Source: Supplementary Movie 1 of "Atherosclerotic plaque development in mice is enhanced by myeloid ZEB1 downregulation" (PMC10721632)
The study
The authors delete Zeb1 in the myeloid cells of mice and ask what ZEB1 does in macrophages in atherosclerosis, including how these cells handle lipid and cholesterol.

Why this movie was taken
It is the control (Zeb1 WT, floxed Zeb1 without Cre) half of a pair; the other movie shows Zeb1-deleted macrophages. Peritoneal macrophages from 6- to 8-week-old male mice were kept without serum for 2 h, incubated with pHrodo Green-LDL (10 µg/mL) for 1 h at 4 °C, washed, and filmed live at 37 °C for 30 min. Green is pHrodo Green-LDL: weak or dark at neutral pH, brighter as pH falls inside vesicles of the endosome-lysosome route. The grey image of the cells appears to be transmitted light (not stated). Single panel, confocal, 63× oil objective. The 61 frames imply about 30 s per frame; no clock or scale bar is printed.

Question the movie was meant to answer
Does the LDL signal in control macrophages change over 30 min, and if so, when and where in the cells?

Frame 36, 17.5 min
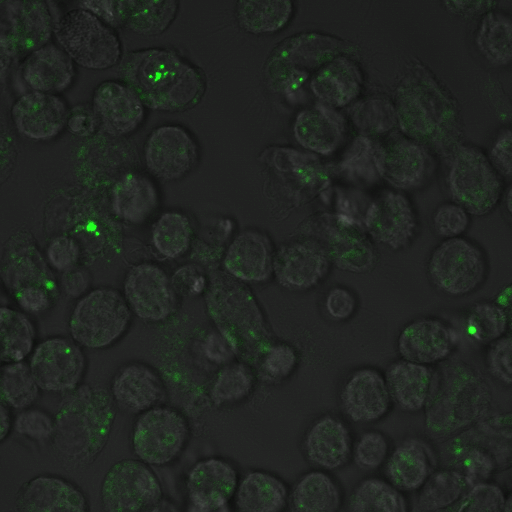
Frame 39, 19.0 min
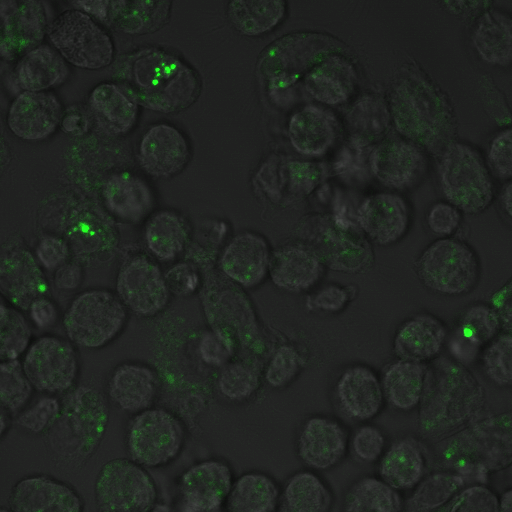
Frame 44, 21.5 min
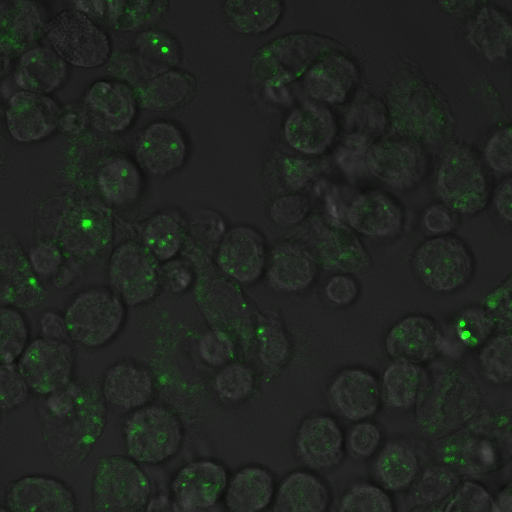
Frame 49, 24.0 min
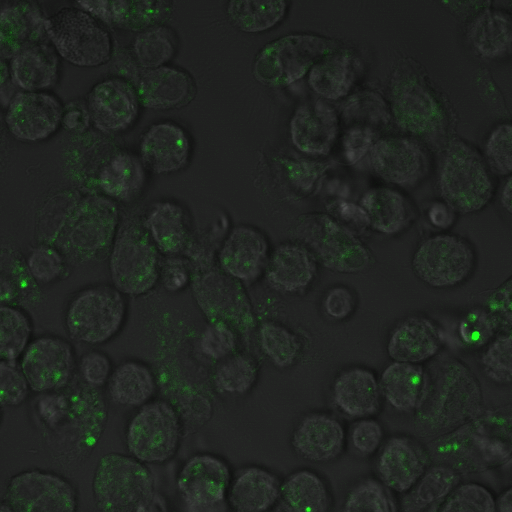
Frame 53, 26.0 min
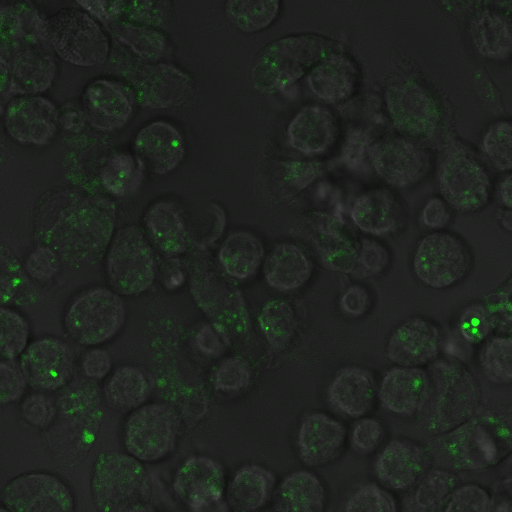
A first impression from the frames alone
A rounded cell with its own nucleus-like ring leaves an oval macrophage, taking nearly all the bright acid LDL stores. The frames show two nucleus-like rings within one oval outline at 19 min. The pHrodo-LDL cluster and one ring then bulge outward, and by 21 to 21.5 min there are two bodies. The departing body carries the bright spots and the remaining cell is nearly dark. Live escape of an inner cell (emperipolesis or entosis-like) would be unusual in resident macrophages handling LDL, and it would mean a bright 'macrophage' can be two cells. A cell sliding off the top of, or out from under, its neighbour explains the frames equally well. Late separation of a binucleate cell is less likely, because no furrow or midbody is seen. The uneven split of LDL signal is notable in either case, since it suggests two cells with very different uptake.

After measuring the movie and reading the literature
Lipid-carrying cell squeezes out from a macrophage
In one film of control mouse belly-cavity macrophages, one apparent large cell proves to be two: a smaller mobile cell with bright acidic LDL vesicles, outlined by the larger cell for about 20 minutes, squeezes out and stays separate, though whether it was truly inside or only tucked beneath cannot be told.

What cannot be settled comes first. The movie has no membrane dye, nuclear dye, cell marker or z-stack, so whether the departing cell was ever fully inside the macrophage is untested. My numerical ring test failed to help: dim green signal covered 22 of 24 directions before the exit and still 22 of 24 afterwards.

What is seen, once, is a distinct cell leaving an oval macrophage. The oval is two cells from the first frame: a round nucleus-like ring within its own border, and a second nucleus bent into a crescent at the right. Bright acidic LDL vesicles build up beside the inner nucleus. At frame 40 a bulge opens at the top, the vesicles enter it, the nucleus deforms at frame 42, and by 43 the body is outside. The host's nucleus then looks rounder and the gap closes. The freed cell changes shape and remains to the end. The image fault at frame 45 comes later. A bulge that came and went at frames 14-18 may be an earlier excursion, or another cell passing.

This sequence fits escape from a confined place better than sliding off the top or separation of a binucleate cell. I favour an open pocket or a position beneath the host (about 65%) over full enclosure (about 20%). In the same field another small cell emerges from a macrophage's edge within three minutes.

The LDL claim must be narrowed. In frames 43-44 the departing cell has bright vesicles and the host region none, but only 18% and 41% of the bright signal of frame 42 is then in view. The departing cell's spots vanish and return several times, and by the end the host's mean dim signal exceeds the departing cell's (7.6 against 5.9). Different uptake by the two cells is not shown.

Of three overlapping groups in this movie, one gave an exit. Sampled frames of the single Zeb1-deleted movie show none, in a less crowded field; this says nothing about genotype.

The paper's passages I read do not mention the event. Its Fig. 4d appears to show this field in green only, where two bright control clusters lie in overlapping cells. Neutrophils leaving megakaryocytes alive are known from live imaging (PMC6494422). What is left as new is one event in a new setting. A membrane dye with fast z-stacks would decide it.

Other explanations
1) Beneath the host or in an open pocket (about 65%, leading). For: a small cell emerges at the edge of another macrophage in frames 1-6; protrusions appear at different sites (frames 10, 14-19, 29-38); the weakest ring sector is the upper left, where the first bulge appears. Against: no height information, so not shown either.
2) Full enclosure and escape (about 20%). For: concentric contours for about 19 min, narrow exit, crescent host nucleus. Against: no membrane marker or z-stack; several protrusion sites; ring score unchanged after exit.
3) Sliding off the top (about 10%). For: some blurred protrusions; transmitted light cannot rank heights. Against: bulge-first release with a deformed nucleus and a bent host nucleus are not expected.
4) Late separation of a binucleate cell (about 4%). Against: inner cell has its own border from frame 1; no furrow or midbody seen. No membrane label to exclude it fully.
5) Focus or splice artefact (about 1%). Against: fault at 45 follows the separation; drift smooth.

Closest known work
Opened: PMC6494422 (keyword passages). Live mouse neutrophils enter megakaryocytes and exit intact, in minutes to over an hour; B cells and monocytes are also found inside. Same: a live blood-lineage cell leaves a larger one and stays intact. Differs: megakaryocyte host, membrane markers show the inside location, no LDL. Left as new here: only the setting (a peritoneal macrophage and an LDL-bearing partner), in one event, with the inside location unproven.
Not opened, abstracts only: PMC5552246 (stimulated macrophages phagocytose live cells); PMC5624876 (stages of entosis in adherent tumour cells); PMC5386181 and PMC8325834 (leukocytes inside tumour or other cells); PMC3194661 (emperipolesis in granulomas). 8 searches of titles and abstracts gave no filmed exit of a live LDL-loaded cell from a macrophage; full texts and older literature were not covered.

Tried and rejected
Repeat/splice and drift test: clean apart from faults at 15 and 45. First pair ROI clipped the top vesicles in 40-42; a larger window removed that false fall. Ring coverage as proof of enclosure: rejected, since it stays at 22 of 24 sectors after exit and includes inner-cell vesicles. 'Takes nearly all LDL stores': narrowed, since only 18-41% of the bright window signal is in view in frames 43-44. LDL expelled or neutralised on release: not supported, since spots return at 51, 54 and 57-60. Genotype difference: not testable with one field each. Nuclear shape was not measured, and sizes are by eye in pixels.

